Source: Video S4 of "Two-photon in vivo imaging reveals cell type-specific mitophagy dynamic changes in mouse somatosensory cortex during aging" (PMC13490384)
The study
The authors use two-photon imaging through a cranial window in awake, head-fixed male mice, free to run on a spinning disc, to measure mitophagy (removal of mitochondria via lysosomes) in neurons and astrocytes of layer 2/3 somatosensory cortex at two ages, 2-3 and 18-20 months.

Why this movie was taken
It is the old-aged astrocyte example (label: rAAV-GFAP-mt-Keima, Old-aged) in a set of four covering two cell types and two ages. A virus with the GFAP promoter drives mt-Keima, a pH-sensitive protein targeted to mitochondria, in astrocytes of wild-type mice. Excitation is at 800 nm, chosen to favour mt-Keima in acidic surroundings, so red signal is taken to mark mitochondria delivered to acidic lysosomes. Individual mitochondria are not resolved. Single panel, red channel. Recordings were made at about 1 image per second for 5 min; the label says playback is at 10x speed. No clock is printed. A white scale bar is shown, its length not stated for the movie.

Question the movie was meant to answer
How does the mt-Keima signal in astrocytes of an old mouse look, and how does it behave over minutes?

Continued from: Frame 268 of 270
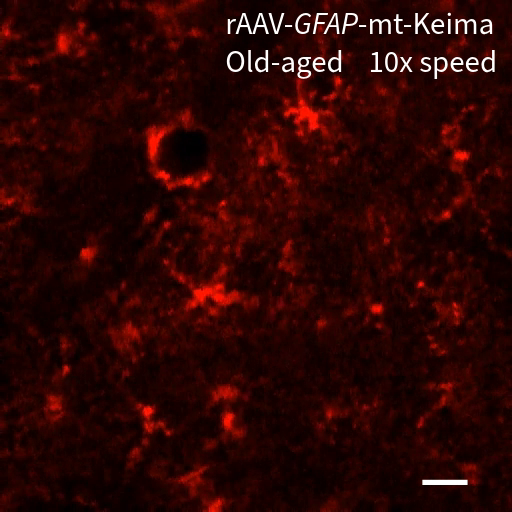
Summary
Astrocytes dispose of damaged mitochondria by enclosing them and delivering them to acidic lysosomes. Mt-Keima survives there, so its acid-weighted signal reflects accumulated delivery minus clearance. In this old mouse, the signal marks probable astrocyte somata, main branches and a perivascular crescent, over a dim mesh that is probably fine processes. The 270 frames hold 90 distinct images, each shown three times, so at the stated one image per second the movie covers about 90 s, not the full five-minute recording. These compartments stay in place throughout, and no cluster clearly travels, divides or is lost for good.

The visible changes are reversible and shared. From frame 1 to 25, about 8 s, a star-shaped astrocyte sharpens, softens and sharpens again while its neighbour does the opposite. The view is steadier from frame 25 to 133, about 36 s, apart from a small swing at frames 37–40; it shifts at frame 136 and comes back by frame 148. Brief displacements recur at frames 187, 202, 211, 220 and 262, an opposite swing to an opening-like view lasts one image at frame 205, and a slower drift leaves the last third at a slightly different depth from the first half. Distant cells change together within about a second and familiar patterns return, so brain movement in depth, sometimes with jagged scan rows, explains this better than bursts of mitophagy.

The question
The movie answers this partly. The old astrocytes' signal is patchy: bright clusters in probable somata, branches and perivascular covering, over a dim mesh (frames 1, 97, 184). Over about a minute and a half it shows no visible net gain or loss. Where early and later images share nearly the same depth (frames 16–88 against 139–196), overall brightness differs by under 2% and the star-shaped cell, forked cluster and crescent by about 4% or less. Frames 25–133 are the steadiest stretch; frames 202, 205 and 208 show how a shift mimics change. A slowly turning-over lysosomal store fits, but balanced delivery and clearance would look the same, and 90 s is short for mitophagy. One channel cannot exclude neutral-mitochondria signal or lipofuscin, which in other aged mice occurs in the lysosomes of many cortical astrocytes (PMC10067636). One old-mouse example shows no age effect or mitophagy rate.

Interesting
1. The perivascular covering is unevenly loaded: its crescent stays strongest along the same wall segments (frames 1–268). Endfeet may differ in mitochondrial disposal, or an adjacent soma may supply the signal. The young-mouse astrocyte movie also shows vessels with uneven bright rims, so this need not be a feature of age. Confidence is moderate for the pattern, low for the cause. Z-stacks with vessel dye, an endfoot marker and a second Keima excitation would test this.

2. The vessel's dark profile is up to about 4% larger in several displaced images (frames 187, 202, 220, 262) and smallest in the opposite swings (frames 19, 205). It changes in the same image as the tissue, with no delay, and what displacement does not explain is within about 1.5%. A different cut through the vessel therefore accounts for it without dilation, although a small running-linked dilation is not excluded. Plasma dye, fast volumetric imaging and wheel tracking would separate these.

3. A small ring far from the vessel, about 0.4 scale bars across, stays in one place, closing at some depths (frames 136, 184, 268) and breaking up at others (frames 1, 205, 262). It may be acidified material around an astrocyte nucleus or a capillary. Confidence is high that it is a fixed structure, low on its identity. Nuclear and vessel labels would identify it, and spectral imaging could exclude lipofuscin.

